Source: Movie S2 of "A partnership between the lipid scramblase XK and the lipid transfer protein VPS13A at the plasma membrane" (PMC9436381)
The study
The authors ask how and where in mammalian cells VPS13A, a lipid transfer protein anchored to the endoplasmic reticulum, relates to XK, a lipid scramblase of the plasma membrane. Mutations in the two genes cause similar diseases (chorea-acanthocytosis and McLeod syndrome).

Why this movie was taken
To test what the PH domain of VPS13A associates with at the cell surface. A live COS-7 cell co-expresses EGFP-PH(VPS13A), the isolated PH domain in the cytoplasm (left panel), and XK^Twin-Strep, XK with a short tag in an extracellular loop (right panel). The right panel shows Strep-Tactin XT, a tetrameric tag-binding protein carrying the dye DY-649, added to the medium at time 0; it reports only XK exposed at the cell surface. Both panels are greyscale views of the same field by spinning-disk confocal microscopy. The printed clock runs from -60 s to 355 s, about 5 s per frame (calculated). Scale bar 5 µm.

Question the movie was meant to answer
How are the PH domain and surface XK distributed before and after Strep-Tactin is added, and how do the two signals relate?

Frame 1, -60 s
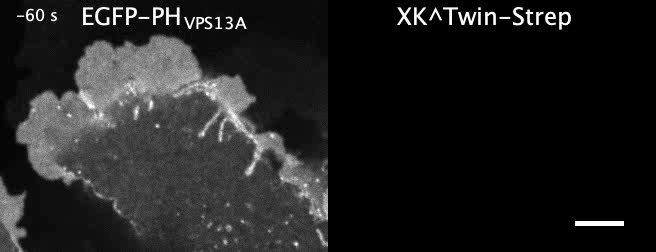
VPS13A is a rod-like protein thought to carry lipids between membranes it bridges, held to the ER at one end, with its PH domain near the other. XK spans the plasma membrane and scrambles lipids between its two leaflets, so a partnership could let lipids delivered to the cytosolic leaflet equilibrate across the bilayer. Here the PH domain is isolated from the rest of VPS13A, so its location reports what it can bind by itself in a cell with abundant XK. Strep-Tactin will reveal surface XK from outside and, being tetrameric, could also crosslink and cluster it. If the PH domain binds XK, directly or in a complex, it should follow XK across the membrane; if it binds mainly lipid, it need not.

Before addition, the PH domain already appears membrane-associated. It is brighter in the thin, ruffled lamellipodia than over the cell body, although they hold little cytosol; their two closely apposed membranes probably both contribute to the optical section. It also marks the cell margin, inward-running tubules or folds, and scattered puncta and small rings, probably endocytic vesicles. XK is undetected only because its probe is absent, so colocalization cannot yet be judged.

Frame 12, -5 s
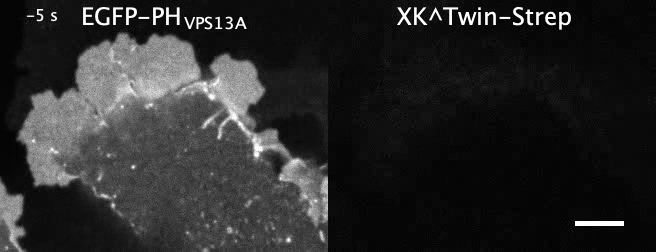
The cell keeps remodelling its edge, and the PH domain stays with the membrane throughout. One lamellipodial lobe advances about 2 µm, mostly in the first 30 s, probably pushed by branched actin assembly. The PH domain covers the new sheet at much the same brightness as the old, with no obvious lag or enrichment at its tip. That suggests it binds something that spreads readily through the plasma membrane, or exchanges quickly from the cytosol; either XK or a lipid would fit.

Two of the inward tubules persist and shorten slightly, while the longest shrinks back almost to the margin, so these are dynamic membrane structures, either retracting folds or tubules pinching off. Bright puncta at the base of the lamellipodia also move or disappear.

From about -10 s a very faint Strep-Tactin signal appears, strongest over the lamellipodia and their base, while the cell body stays darker. Some probe has probably reached the cell surface slightly before the nominal time 0, but the label is still too weak to compare XK with PH.

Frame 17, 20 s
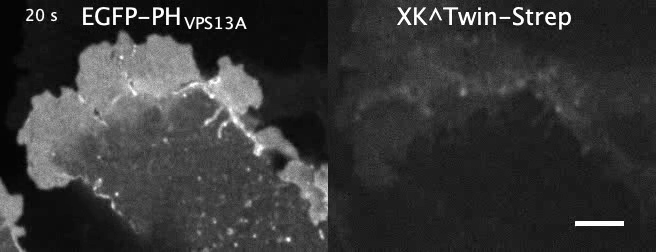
Strep-Tactin is now reaching the cell and beginning to bind exposed XK. Its signal climbs steadily, as a weak uniform rise, probably free probe, and as structure on cell surfaces. The cell body stays dark, as expected for a protein that cannot cross the membrane. Label beyond the PH-bright cell is stronger than this uniform rise and stops at a definite edge, so part of it probably lies on a neighbouring cell with very little PH, bound to XK or nonspecifically.

The first clear surface XK lies along the base of the lamellipodia, with brighter spots from about 5-10 s, while the lamellipodial sheets are only faintly labelled. Several spots match PH-rich sites, notably the inner ends of the clefts between lobes and the folded margin. This is the first overlap between the two, but folded membrane would concentrate any surface protein, so it does not yet show binding. The PH-positive tubules at the margin also become faintly labelled by 15-20 s, so probe reaches their lumen: they are probably invaginations open to the medium. Deeper PH puncta lack clear XK signal, consistent with closed endosomes.

The PH domain keeps its broad distribution across the lamellipodia, so early Strep-Tactin binding has not visibly rearranged it. Labelling is probably far from complete.

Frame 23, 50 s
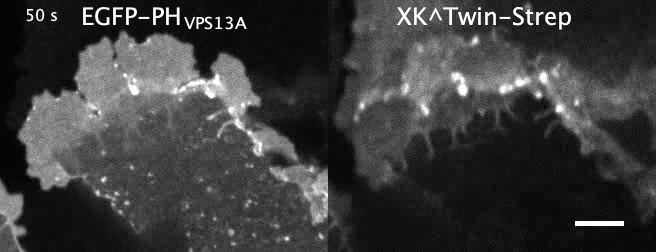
Strep-Tactin labelling of surface XK accelerates, and the PH domain begins to concentrate at the same sites. XK becomes intense at the inner ends of the clefts between lobes and along the folded margin, while the lamellipodia fill in more evenly. At the central cleft the PH domain grows into a larger, brighter spot between about 30 and 50 s. At the front notch of the central lobe, where an XK spot stood out from about 25-30 s, a small PH spot emerges by 45-50 s; a fainter XK spot on the adjoining lobe has no PH partner yet. Crosslinking by tetrameric probe may be gathering XK and drawing PH along, but the outer lobes are also pulling in and the clefts widening, so folding could bring both together at the clefts.

The label also outlines the PH-poor neighbour more sharply. The brightest XK spots on the left lobe lie along the rim that meets this neighbour, not along its free side, so contact between the two cells may favour gathering.

The curved PH-positive tubules at the margin now carry clear XK label. From about 30 s, fine branched processes also emerge towards the cell body, with little PH counterpart, perhaps probe in narrow folds or under the cell. Deep PH puncta remain unlabelled.

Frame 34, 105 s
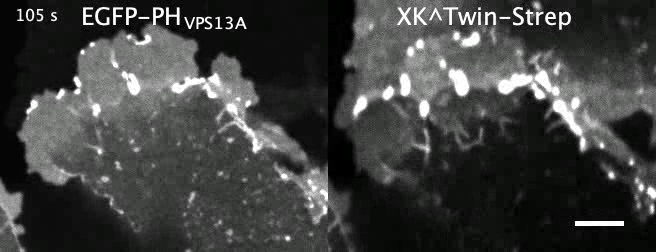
Surface XK is now coalescing into dense patches, and the cytosolic PH domain is gathering at most of them. XK patches brighten and merge, most rapidly up to about 80 s; their total area grows from about 5 to 24 µm². PH at the central lobe's front notch grows into an arc matching XK by 60-70 s, and spots on the adjoining lobe's edge gain PH from about 70 s. In each case XK label came about 20 s before PH, although probe arrival sets when XK becomes visible. Meanwhile PH dims by roughly 10-15% across the open sheets while the cell body falls less, suggesting redistribution, though bleaching may contribute.

Strep-Tactin cannot touch the PH domain, so crosslinked XK probably draws it along, directly or through a complex. Folding is less likely to explain every new patch, but lipids trapped with XK remain possible.

Place matters too: about half of the cell edge facing the labelled neighbour now carries dense XK, and none of the free edge does. Tetrameric probe could be bridging XK on the two cells, if the neighbour's label is also XK, or the contact may supply folded membrane.

One branched inward process now carries PH along its length, so it is probably a plasma-membrane tubule or fold. Others still lack clear PH, and most deep PH puncta remain without XK label.

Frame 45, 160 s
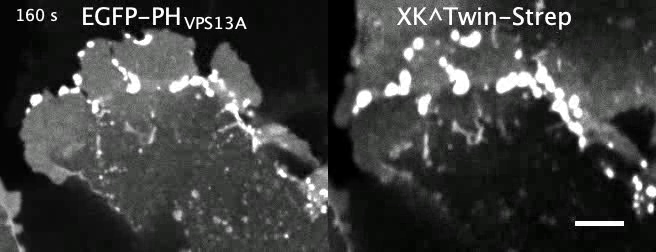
XK clustering is slowing into consolidation, and the PH domain keeps accumulating at the clusters. Surface XK patches swell, round up and partly fuse along the lobe edges and folded margin, with only a few new beads, mainly along the right margin and the central lobe's right edge. Matching PH spots grow too, most clearly along the rim of the left lobe, as expected if PH exchanges from the cytosol onto crosslinked XK or its complex.

The clusters still lie almost entirely where the cell meets or overlaps its labelled, PH-poor neighbour: about 60% of that edge carries dense XK, against almost none of the free edge. PH gathers in the same pattern, although it covered the free edge too before probe arrived. This fits gathering driven by cell contact or by probe bridging the two cells, rather than a general property of the cell's rim.

The right lobe extends about 1 µm, and PH covers the new membrane evenly without a patch at its tip, so dispersed PH remains available.

The branched process beneath the central lobe, first seen with XK label alone, gains PH from about 140 s. Others become beaded, perhaps fragmenting into vesicles; most deep PH puncta still lack XK.

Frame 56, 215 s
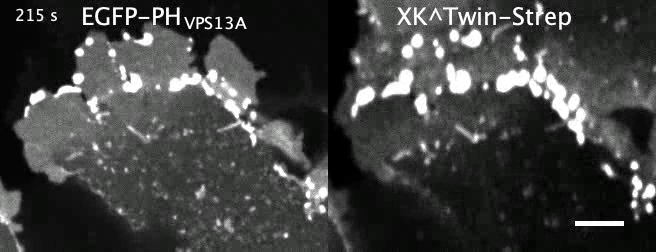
Surface XK is now in a few stable clusters that mostly reshape and fuse, and the PH domain continues to match them. Two XK patches on the left lobe's rim smooth into one elongated body with a matching PH band. A small cluster beneath the central lobe splits in two around 190 s, and one part joins the large central patch by about 205 s, so clusters remain mobile. New XK beads along the central lobe's right edge carry small PH spots, and PH becomes more distinctly beaded at the base of the right lobe.

The inward processes simplify: the branched one loses an arm and becomes a short rod carrying both signals, while the vertical one shortens and its PH resolves into beads by 215 s. This is compatible with early fragmentation and endocytic uptake, but continuity with the surface or between beads cannot be judged. Most deep PH puncta still lack clear XK label.

PH remains even across the sheets but is now about a fifth to a quarter dimmer than at 30 s, while the cell body has changed little. Uniform bleaching alone would not give that difference, so clusters probably draw on the dispersed pool without exhausting it. What remains may be held partly by lipid or unclustered XK.

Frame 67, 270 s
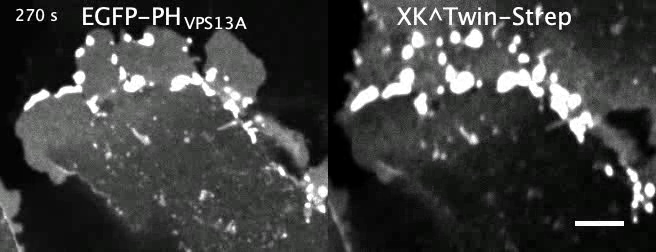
Clustered XK is now mostly fusing with its neighbours, and the PH domain changes shape with it. On the left lobe's rim, an XK patch and its thin tail merge into one smooth band, with a matching PH band by about 235-240 s. Along the right margin, XK beads gradually pack into lumpier aggregates. PH follows, though it still resolves separate beads where the intense XK signal blends. Continued crosslinking by tetrameric probe probably holds the merged clusters together.

The inward processes shrink further. The leftmost one is gone by about 240-250 s. The vertical one, still a short rod at 230 s, gives way to separate puncta by about 250-260 s, and nearby puncta at 270 s carry both signals. The rod beneath the central lobe shortens and thickens at one end. Co-labelled puncta support uptake of XK with PH attached, although scission is not resolved. The straight process at the right margin persists, so not all are breaking down.

The right lobe broadens by about 1 µm, and PH again covers it evenly without marking its advancing edge. The larger deep PH puncta remain without clear XK label.

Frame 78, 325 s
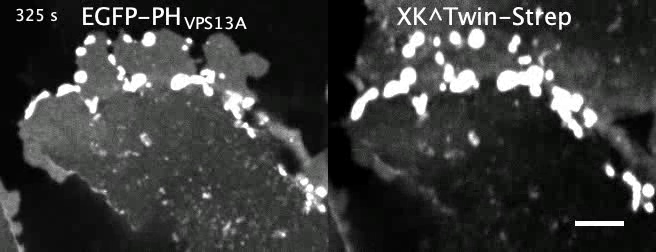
XK and the PH domain have reached a near-steady arrangement: clusters persist and pack more tightly, and the area of dense XK, about 44 µm², no longer grows. Beside the central lobe, neighbouring XK patches merge into a broader body, and PH forms a matching elongated band there. Along the right margin, XK aggregates rearrange and one bead stands out on their outer side, with PH alongside. This lasting match through changes of shape favours a stable association with XK or its complex, although co-clustered lipid is not excluded.

The straight process at the right margin shortens from about 290 s and is gone by about 310 s in both channels, so the one that seemed to persist was only slower to go. It may have retracted into the margin or left focus. The rod beneath the central lobe is now a compact body still carrying both signals, while co-labelled puncta to its left fade.

The right lobe partly retracts, leaving a rounded protrusion by 315-325 s, yet PH stays even across it. The cell therefore still remodels its edge while the clusters hold.

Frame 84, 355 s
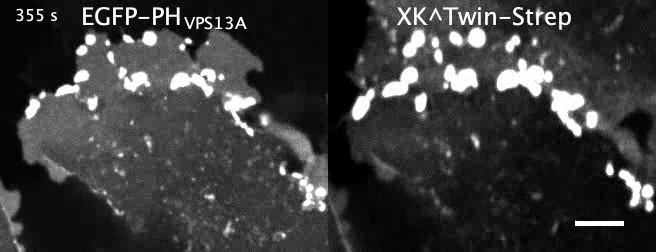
The clusters hold through the end of the movie, with surface XK rounding up and the PH domain following. On the left lobe's rim, the elongated XK patch shortens into a compact body, mainly after about 345 s. PH draws in with it but resolves into a larger spot and a small neighbour. Where the left and central lobes meet, a Y-shaped patch becomes a single rounded body in both channels. Continued crosslinking and contraction of the underlying membrane could each drive this rounding.

The compact body beneath the central lobe still carries both signals, as expected if XK is taken up with PH attached. Meanwhile the right lobe keeps retracting, by up to about 1.5 µm, and its rounded protrusion thins to a hooked tip; PH stays even across what remains.

Over the whole movie, PH shifts from broad membrane labelling to lasting clusters matching XK gathered from outside the cell, and the open sheets lose about a third of their PH while the cell body hardly changes. That supports association with XK or its complex. Direct binding is not shown here, although in other work a cytosolic β-hairpin of XK is needed for complex formation with the C-terminal PH domain of VPS13A [PMC13178662]. The persistent dispersed PH could be held by unclustered XK, lipid or both.

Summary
VPS13A is thought to deliver lipids between membranes, and XK scrambles lipids across the plasma membrane, so a partnership could couple transfer to scrambling. Here the isolated PH domain reports what that part of VPS13A binds, while tetrameric Strep-Tactin labels surface XK from outside and probably crosslinks it.

From -60 to 0 s the PH domain spread broadly over the lamellipodia, with brighter signal on marginal folds, tubules and intracellular puncta. Faint Strep-Tactin label reached the cell at about -10 to 0 s, and distinct surface XK spots stood out along the base of the lamellipodia by 5-20 s. Between about 40 and 105 s XK gathered into dense patches, and PH accumulated at most of them, at some sites about 20 s after XK label appeared. By 160 s matching clusters lined the folded margin and the edges facing a labelled neighbouring cell with little PH, while free edges had almost none. They then fused, packed and rounded up until 355 s, and PH followed these changes. PH across the open sheets fell by about a third from 30 s to the end while the cell body changed little. Inward processes carrying both signals shortened or fragmented, suggesting uptake. The lamellipodia kept remodelling, with dispersed PH on them throughout.

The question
The movie answers this partly. Before addition PH is broadly membrane-associated (-60 s), but XK's distribution is unknown because its probe is absent. By 20 s surface XK is faintly visible in spots, when PH is still broad. By 160 s PH is concentrated at most XK clusters, and the match persists through fusion and rounding at 270 and 355 s. Because the probe acts outside and PH lies inside, this clearly shows coupled redistribution and supports association with XK or its complex. It does not prove direct binding: co-clustered lipid or membrane folding could contribute, and no control lacking XK or carrying a mutant PH domain is shown here. Other work supports a direct contact: a cytosolic β-hairpin of XK pairs, in a predicted structure, with a β-strand in the C-terminal PH domain of VPS13A, and mutating residues at that interface disrupts the mouse complex [PMC13178662].

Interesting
First, XK clusters form where the cell meets or overlaps the labelled neighbour: about 60% of that edge carries dense XK at 160 s, against about 3% of the free edge. Probe may bridge XK on the two cells, or contact may supply folded membrane or cortical actin. Confidence in the pattern is high, in the cause low, since the neighbour's label could be nonspecific. Isolated cells, neighbours lacking XK and a monovalent probe would test this.

Second, some inward processes gain both signals, then shorten or break into puncta. Crosslinking may drive endocytosis of XK with PH attached; in muscle, crosslinking acetylcholine receptors with streptavidin quantum dots induces their endocytosis [PMC3934987]. Confidence is moderate, since scission is unresolved and structures may leave focus. Quenching or stripping surface probe, with and without dynamin inhibition, would separate internalized from surface XK.

Third, PH remains even, though dimmer, across the sheets, including newly extended membrane, and most deep PH puncta lack clear XK label. Separate lipid-bound pools are possible, but unclustered or unlabelled internal XK could also hold PH. Confidence is low; XK knockout, PH mutants and total-XK labelling would help.

